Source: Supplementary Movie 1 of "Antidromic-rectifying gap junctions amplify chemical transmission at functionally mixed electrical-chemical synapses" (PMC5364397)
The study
The authors record electrically from neurons and muscle in dissected adult C. elegans to test how premotor interneurons (AVA) communicate with A-type cholinergic motor neurons, which serve backward locomotion.

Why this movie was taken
It pairs a recording from one A-type motor neuron, VA5, with calcium imaging of nearby body-wall muscle. The worm, glued and cut open, expresses GCaMP2 in body-wall muscle (brighter when calcium rises); no stimulus is described. Top: fluorescence in false colour (scale 0 to 16383, blue low, red high), with coloured outlines, presumably individual muscle cells; scale bar 20 µm. Middle: fluorescence intensity against time (min:s), line colours matching the outlines. Bottom: whole-cell current from VA5, held at -60 mV, inward current downward, scale 5 pA and 10 s; the full trace is already displayed in the first frame. Images were acquired at 16 per second for 3 min; the playback speed is not stated.

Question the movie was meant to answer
How does calcium in the muscle cells vary over time, and is there any relation in time to the currents in VA5?

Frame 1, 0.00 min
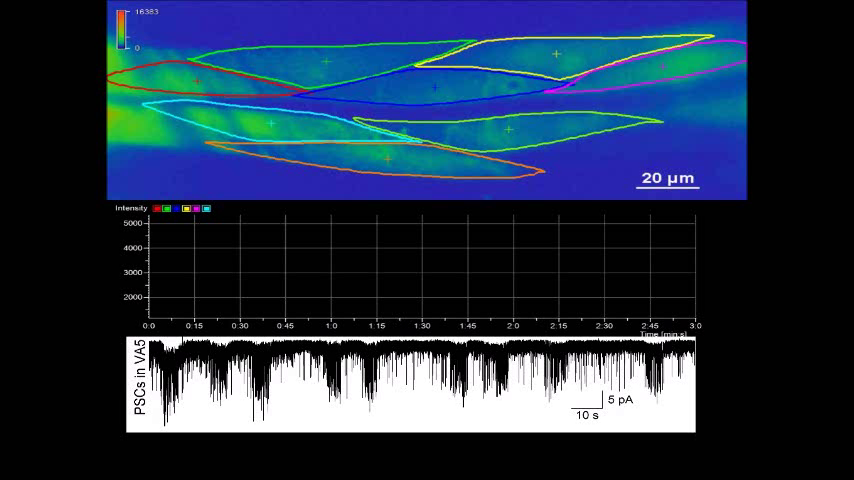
The preparation joins two levels of the worm's backward-locomotion circuit: VA5, an A-type cholinergic motor neuron, and spindle-shaped body-wall muscle cells lying end to end in overlapping rows. From other work, AVA interneurons drive A-type neurons, whose acetylcholine depolarises muscle. Calcium then enters through voltage-gated channels and triggers contraction, while gap junctions can help neighbouring muscle cells fire together. GCaMP2 reports that calcium step.

VA5 receives its input in clusters: the complete current record shows about nine bursts of inward events, irregularly spaced over 3 min, with sparser single events between them. Some bursts, clearest in the first, also carry a sustained inward shift, probably from overlapping synaptic events, perhaps with current through electrical synapses. Because VA5 is clamped at -60 mV, its own output is probably restrained, so any matching muscle activity would more likely reflect drive shared with other motor neurons.

For now most of the outlined muscle cells sit at low GCaMP2 signal, and no intensity trace has begun. Cells toward one end of the field are brighter and patchy, but a single frame cannot separate raised calcium from uneven expression or tissue thickness. The test is whether muscle calcium rises alongside VA5's bursts, the first of which comes within about 10 s.

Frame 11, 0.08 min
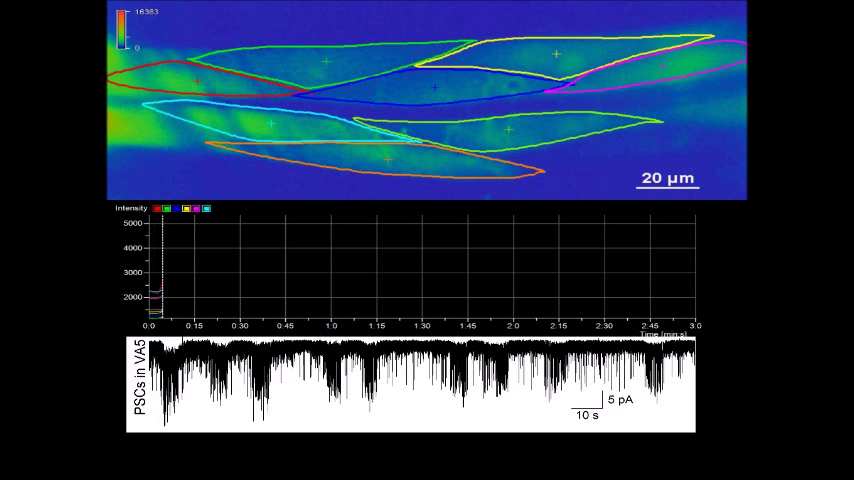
The muscle is leaving rest as VA5's first burst of input begins, and calcium rises first beyond the brighter end of the outlined cells. For roughly 4 s the GCaMP2 traces stay flat, so calcium entry and clearance are balanced. Then, near 4.5 s on the plot's clock, the outlined cell at the brighter end turns upward, from about 2,200 to 2,500. Muscle just past that end, in the neighbouring row, has already brightened by about 30%, whereas the other outlined cells have barely changed, so recruitment is unequal.

On the shared time axis, VA5's inward events thicken from about 3 s, a second or two before the outlined cell turns up. The likeliest link is a common premotor drive, perhaps AVA, reaching both VA5 and other A-type neurons that excite this muscle. GCaMP2 lags calcium and the display advances in steps of about 1.5 s, so the order cannot be resolved. The cells do not visibly shift, which argues against movement as the cause, but a single coincidence is still weak evidence.

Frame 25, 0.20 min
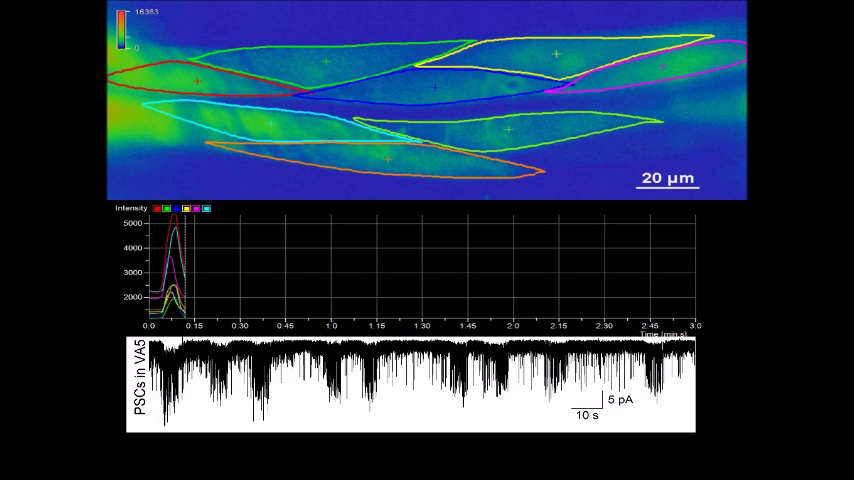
The muscle fires a calcium transient as a group and contracts, matching VA5's first input burst. Every outlined cell in both rows brightens from about 5 s on the plot's clock, and signals peak between about 7 and 9 s. VA5's burst runs from roughly 4 to 9 s, so muscle calcium starts to fall as the burst ends. This favours shared premotor drive, with gap junctions possibly helping to synchronise the cells.

The calcium does mechanical work. The bands inside the brighter-end cells slide toward the middle of the field, by about 3 µm in one cell. Displacement is greatest near 10 s, a second or two after the calcium crest, as expected if calcium drives contraction. Fixed outlines therefore distort brightness somewhat at that end, but muscle followed as it moves still brightens and dims.

The dimmer-end cell peaks first, near 3,700, and is back close to baseline by 12 s. The two brighter-end cells peak 1–2 s later, one near 4,900 and one above the plotted range, and are still falling, probably because drive lasts longer there. The decline probably reflects pumps clearing calcium once excitation stops, smoothed by GCaMP2's slow kinetics. VA5's next burst, near 20 s, tests whether the pairing repeats.

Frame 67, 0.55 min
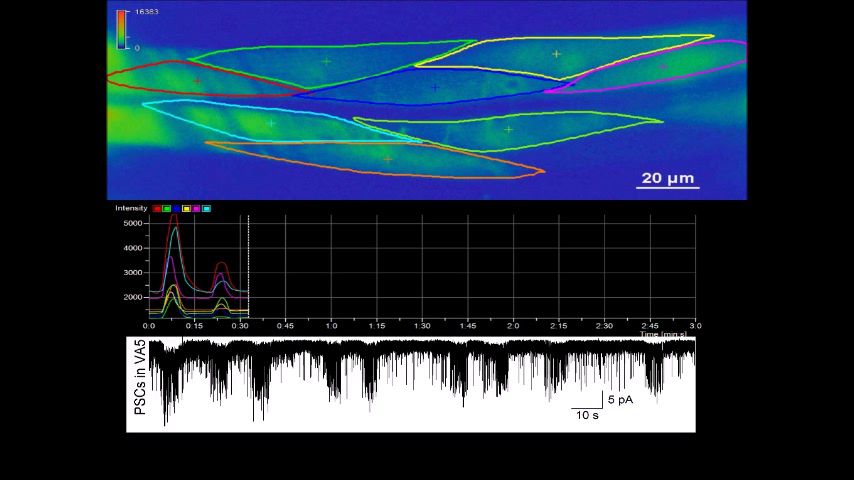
The muscle responds again to VA5's second burst of input, but only part of the group is recruited. On the plot's clock, GCaMP2 signal climbs from about 20 s, peaks near 24 s and is nearly flat again by 29–30 s, while VA5's burst spans roughly 20–26 s. In the quiet interval between, VA5 shows only scattered inward events, and the muscle relaxes to its starting position and finishes clearing its calcium without a new transient, so clustered drive appears to be what matters.

The response is graded and selective. Two outer-row cells toward the brighter end, one beside each of the brighter-end cells, hardly respond, although both joined the first transient. The brighter-end cells rise to only about 3,400 and 2,650, far below their first peaks, and this time the tracked cell does not visibly shift. The dimmer-end cell keeps more of its response, reaching about 3,000.

VA5's burst is also weaker, with less sustained inward current. Probably fewer motor neurons were recruited, and weak coupling through gap junctions did not bring in the two silent cells. Incomplete recovery of muscle or synapses could also contribute; VA5's larger third burst, just beginning, should help separate these.

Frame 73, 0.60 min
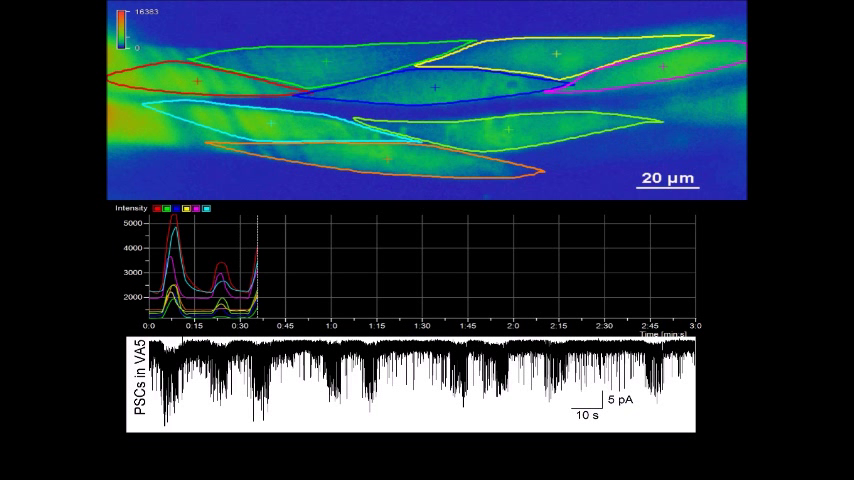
The muscle launches a third group calcium transient as VA5 enters its third burst of input, and this rise is steep. All the outlined cells, including the two outer-row cells that sat out the second transient, leave a flat baseline from about 33 s on the plot's clock. By about 36 s the two brighter-end cells reach roughly 4,000 and 3,400, and the dimmer-end cell exceeds 3,000. All three have already passed their second peaks and are still climbing.

This weakens incomplete recovery as the main reason for the small second response: only about 10 s later, the same cells respond strongly. Variable motor drive is likelier, since the stronger VA5 burst accompanies the larger and more complete muscle response. Cells at opposite ends of the field rise nearly together, which fits shared excitation, possibly aided by muscle gap junctions, better than a slow wave. VA5's inward events also cluster from about 33 s, so the two levels start together within the roughly 1.5 s between displayed images, and neither clearly leads.

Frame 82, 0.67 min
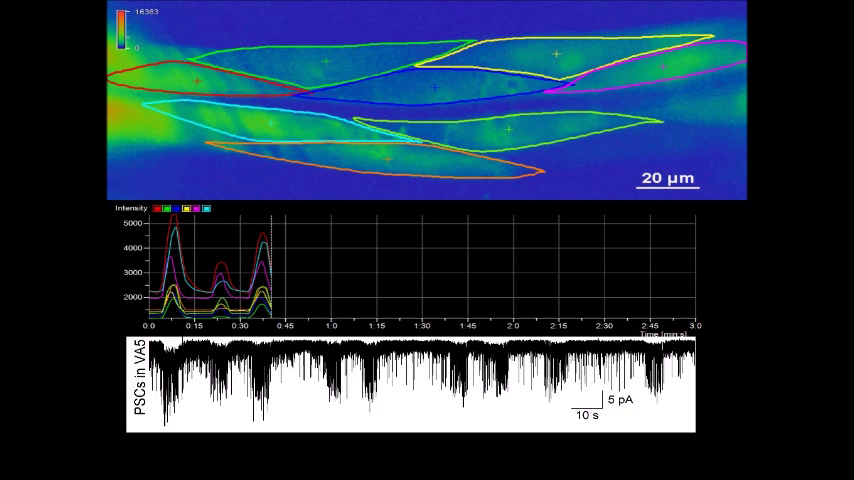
The muscle's third calcium transient crests and collapses as VA5's burst of input ends, so the two levels now match for a third time. GCaMP2 signal peaks at about 37–38 s on the plot's clock, and by 40 s every outlined cell is dimmer, one brighter-end cell having dropped from about 4,250 to 3,000. The muscle contracts again, carrying a brighter-end cell about 2 µm toward the middle of the field. That shift is still near its greatest at 40 s, because force outlasts the calcium crest. VA5's dense inward events stop near 39 s. Excitation has probably ceased, letting calcium pumps and exchangers outpace entry through voltage-gated channels.

Across three episodes, response size follows the strength of VA5's input: the first is largest, the third intermediate (brighter-end peaks near 4,600 and 4,250) and the second smallest. Shared, graded premotor drive explains this better than an all-or-none group response. The dimmer-end cell, peaking near 3,450, varies least, so cells probably differ in their motor input or reporter sensitivity. Any lead in its peak is shorter than the roughly 1.5 s between displayed images, giving little support for a travelling wave.

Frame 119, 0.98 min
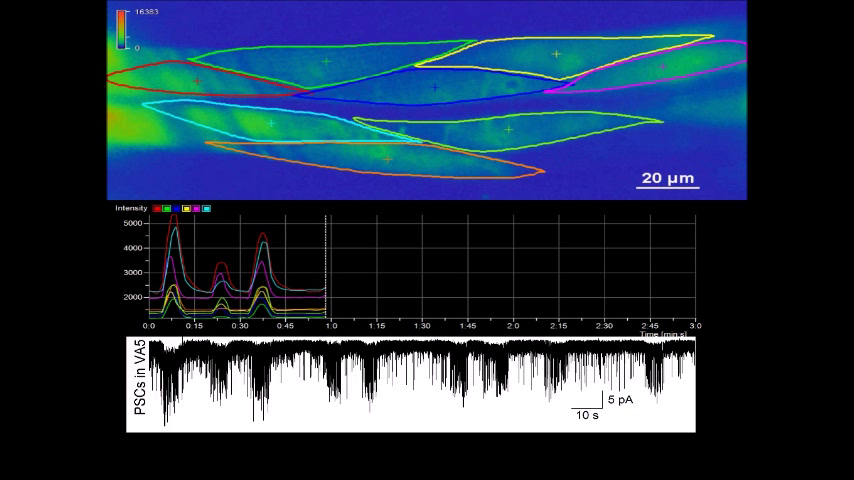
The muscle returns to rest and stays there through the longest gap between VA5 bursts so far, with only a hint of a fourth rise at the end. By about 43 s on the plot's clock the dimmer-end cell is back near 2,000, while the two brighter-end cells are still settling, reaching about 2,300 by 50 s. As after the first burst, recovery is slower there, probably reflecting longer drive, slower calcium clearance or both.

VA5 still receives scattered inward events during this gap, yet no muscle cell produces a transient. Isolated release onto motor neurons therefore seems insufficient; clustered premotor activity, recruiting several motor neurons together, probably is needed. The silence also argues against a regular muscle pacemaker, since the pause follows VA5's irregular timing.

Near 58 s the traces tilt slightly upward and the tissue beyond the brighter-end cells brightens, just as VA5's fourth burst is due. The change is too small to count yet.

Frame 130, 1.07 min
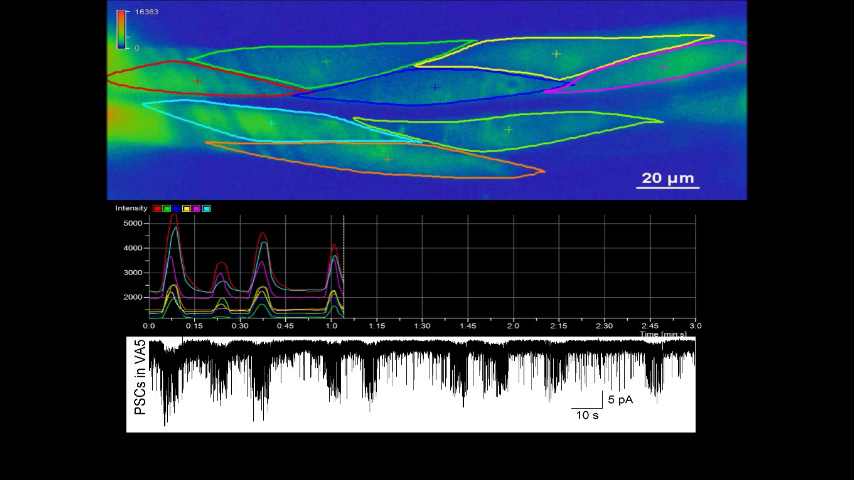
The muscle fires a fourth group calcium transient with VA5's fourth burst of input, so the slight upward tilt near 58 s was a genuine onset. GCaMP2 signal rises in every outlined cell, peaks near 61 s on the plot's clock and is well into decline by 64 s, while VA5's dense inward events run from about 58 to 63 s. After such a long silence, this match makes coincidence less likely and supports shared premotor drive.

The brighter-end cells reach about 4,150 and 3,700, between their second and third peaks. The dimmer-end cell reaches about 3,550, matching or slightly exceeding its third peak although VA5's burst is weaker. Thus the earlier link between response size and VA5 input holds only loosely and not cell by cell, probably because other motor neurons contribute differently to each cell. That cell brightens early again, but only by a second or less. The transient is also brief, consistent with short excitation followed by calcium clearance.

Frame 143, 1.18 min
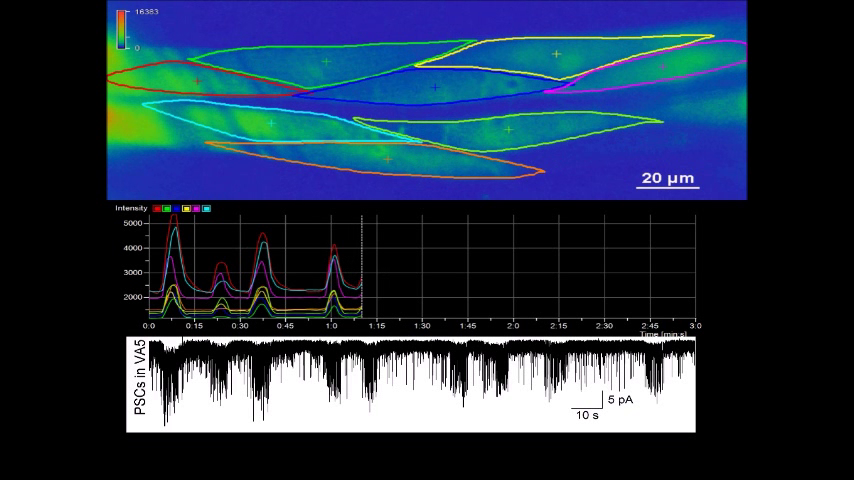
The muscle finishes clearing its fourth calcium load, then starts a fifth rise as VA5's next burst of input begins. On the plot's clock, the dimmer-end cell is already flat near 2,000 by about 66 s, while the more strongly responding brighter-end cell is still settling near 2,400. At about 69–70 s that cell turns up toward 2,600, its brighter-end neighbour rises slightly, the tissue beyond them brightens clearly, and a middle cell in the neighbour's row begins to rise too.

VA5's fifth burst spans roughly 70–75 s, so the upturn fits another round of shared premotor drive. The two start within a second or so of each other. Because displayed images are about 1.5 s apart and the plotted curves are smoothed between them, this order cannot be resolved.

The dimmer-end cell shows no clear rise yet, although the middle cell does, so recruitment does not simply sweep from one end to the other among the outlined cells. This start, unlike the last, follows only a few seconds of rest, so timing varies with VA5's irregular bursts, further evidence against a fixed muscle rhythm.

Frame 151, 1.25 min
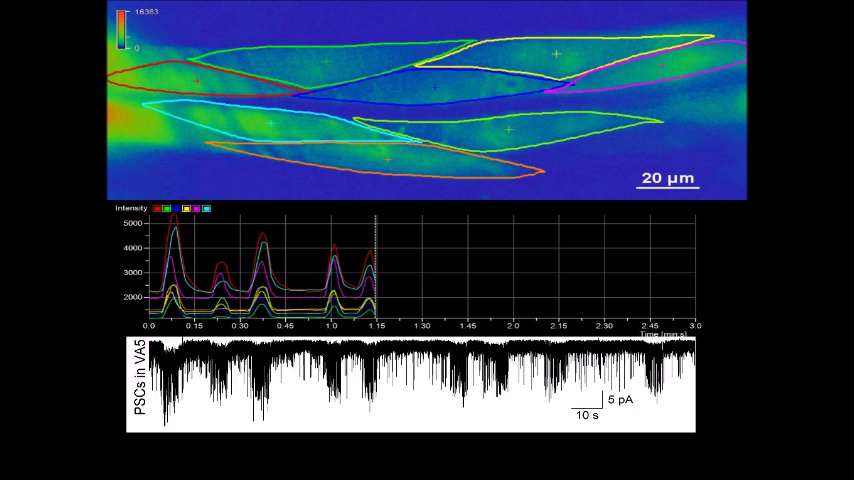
The muscle completes the rise of a fifth group calcium transient and begins to clear it, again during a burst of VA5 input. The dimmer-end cell, still quiet in the last note, has now joined. GCaMP2 signal peaks in all the plotted cells near 73 s on the plot's clock and is falling by about 75 s, while VA5's burst spans roughly 70–75 s. Five matches at irregular intervals make shared premotor drive much likelier than coincidence.

The brighter-end cells reach about 3,900 and 3,300, and the dimmer-end cell only about 2,850, its smallest peak yet, although VA5's burst is about as strong as its fourth. VA5's input therefore predicts timing better than amplitude. Drive from other motor neurons probably differs, or some muscle or synapses had not fully recovered after the short rest.

The dimmer-end cell neither starts first nor clearly peaks first this time, so its earlier slight leads do not indicate a consistent travelling wave.

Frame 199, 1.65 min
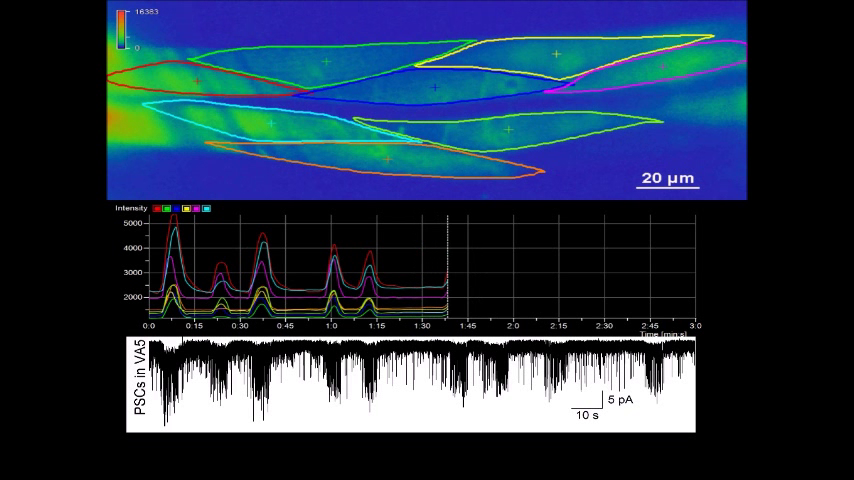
The muscle clears its fifth calcium load, rests through the longest gap between VA5 bursts so far (about 75 to 96 s on the plot's clock), and then begins a sixth group rise just as VA5's input clusters again. The dimmer-end cell is back near 2,000 within a few seconds, while the brighter-end cells settle more slowly and level off near 2,400. That is slightly above their earlier rest, and several weaker cells rest a little higher too, perhaps from raised resting calcium or a slow shift in tissue or reporter signal.

VA5 receives scattered inward events throughout this gap, yet no cell fires a transient. This second long silence strengthens the view that isolated release does not recruit the muscle, and that clustered premotor drive probably does.

At about 96–98 s the brighter-end cell climbs steeply toward 3,000, its neighbour rises less, the dimmer-end cell turns up too, and the tissue past the brighter end has already made more than half of its rise. VA5's inward events start to cluster at about 96–97 s and become dense near 99 s, so muscle and motor neuron input begin together and the muscle shows no clear lead.

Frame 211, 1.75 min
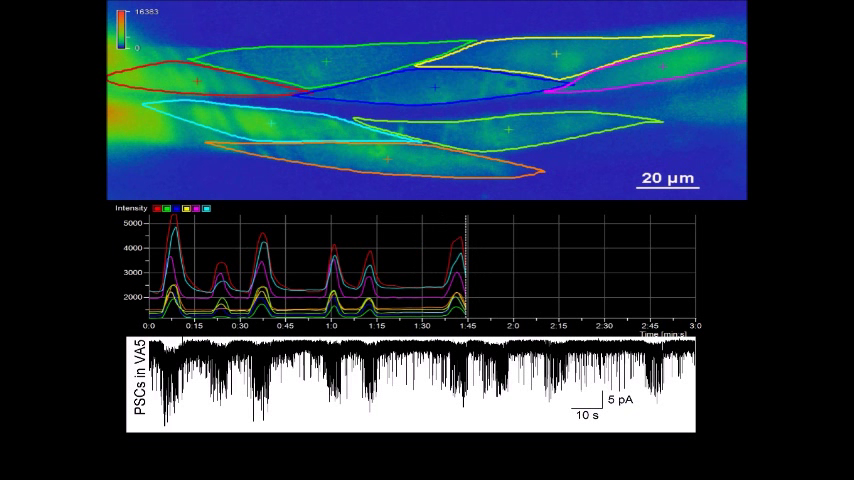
The muscle completes a sixth group calcium transient during VA5's sixth burst of input and is already clearing it. Every outlined cell brightens and then dims, with GCaMP2 peaks at about 101–103 s on the plot's clock, within a burst whose dense part lasts from roughly 99 to 105 s. Calcium starts falling a second or two before VA5's input ends. Effective muscle excitation may stop before input to VA5 does, although a small misalignment of the records could give the same offset.

The brighter-end cell reaches about 4,250, slows, then creeps to 4,450, and its neighbour also climbs late, to 3,800. This broad crest probably reflects continued drive to that end, while the dimmer-end cell peaks about 1 s sooner.

The dimmer-end cell reaches only about 3,000 despite more than 20 s of rest. This weakens my earlier suggestion that short rest explained its small fifth response. Weaker local motor drive or gradual synaptic rundown is likelier.

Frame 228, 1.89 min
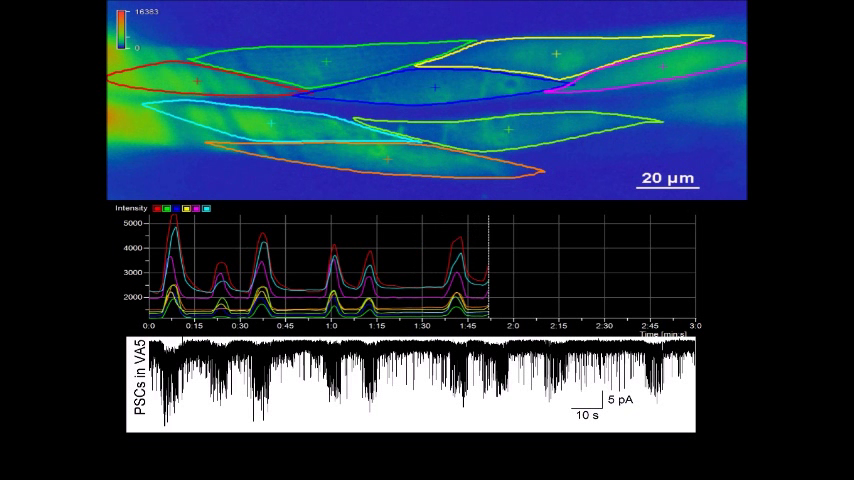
The muscle has only partly cleared its sixth calcium load when a seventh rise begins, again as VA5's input clusters. After the sixth burst, GCaMP2 signal falls quickly and then slowly. The dimmer-end cell is back near 2,000 within a few seconds, but the brightest cell levels off near 2,700 and its neighbour near 2,500, above their earlier rest. Pumps and exchangers probably had too little time to finish at that end, or weak drive continued there.

Between about 110 and 112 s on the plot's clock, the brightest cell climbs to about 3,200 and the tissue beyond it brightens. Its neighbour rises only slightly, but the dimmer-end cell at the far end of the brightest cell's row clearly turns up. Cells at both ends of one row thus start while the other row lags, which fits drive distributed by several motor neurons better than spread from one end. VA5's seventh burst begins at about 110 s, so the muscle does not lead it.

This restart after only about 5 s of quiet implies that the shared premotor drive can return before muscle calcium has fully recovered, so muscle recovery does not set the interval.

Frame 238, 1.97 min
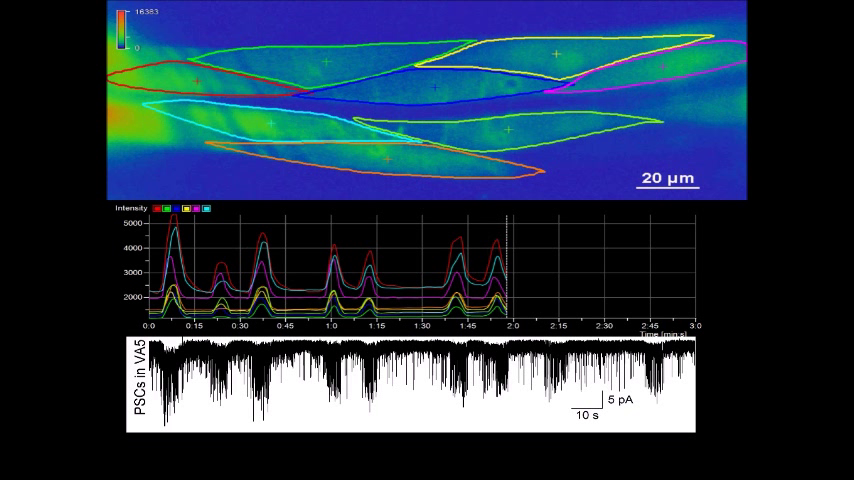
The muscle completes a seventh group calcium transient during VA5's seventh burst of input and is already clearing it. GCaMP2 signal rises in every outlined cell, including the dimmer-end cell, and peaks at about 114–115 s on the plot's clock. By 118 s the brightest cell has fallen from about 4,350 to below 3,000.

Measured from where each cell started, the rise is about a fifth smaller than the sixth in the brightest cell, its neighbour (peak near 3,650), the dimmer-end cell (peak near 2,800) and most weaker cells. Two weaker cells that share the neighbour's side do not shrink, however, and one grows slightly. Overall drive was probably a little weaker or shorter, but it was not scaled equally in every cell, which points to changing local motor input. Incomplete recovery after a short rest could add to the loss, but leftover calcium did not block a strong response.

Calcium falls for 2–3 s while VA5's dense inward events continue to about 117–118 s. Premotor input to VA5 can thus outlast effective muscle excitation, probably because other motor neurons stopped earlier or inhibition began, unless the records are slightly misaligned.

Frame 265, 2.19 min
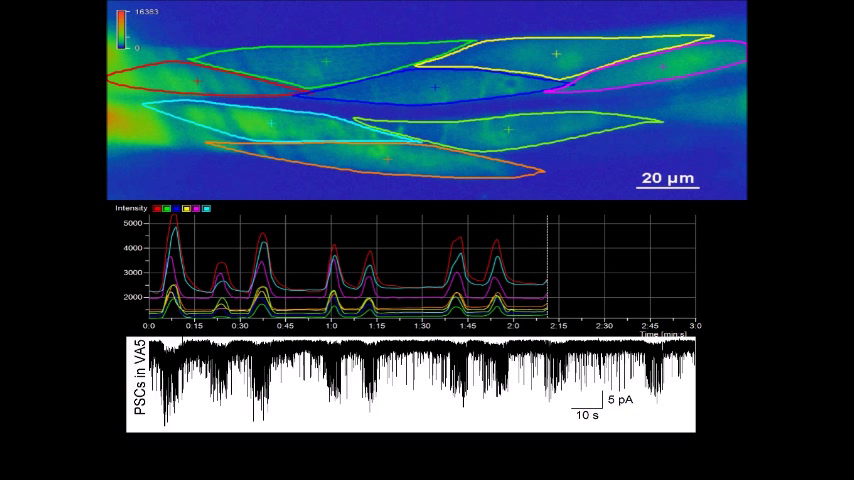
The muscle clears its seventh calcium load, rests for several seconds, and starts an eighth rise just as VA5's next cluster of input begins. The dimmer-end cell returns to about 2,000 within a few seconds. The two brighter-end cells decay more slowly, levelling off near 2,500–2,600 by about 125 s on the plot's clock.

That level is almost flat yet remains above the roughly 2,250 seen at the start. This weakens my suggestion that clearance there was merely cut short. The weaker middle and outer-row cells also rest higher than they began, by smaller amounts, and only the dimmer-end cell has not risen, so the shift is widespread. Higher resting calcium, weak tonic drive or a change in reporter signal could cause it. The tracked brighter-end cell has also come to rest about 1 µm from its starting position, so altered tissue position or focus may contribute.

VA5 still receives scattered inward events during the pause without a muscle transient, again suggesting that isolated input is not enough. At about 131 s muscle just past the brighter end brightens strongly while the outlined cells only begin to tilt upward, within about a second of VA5's eighth burst.

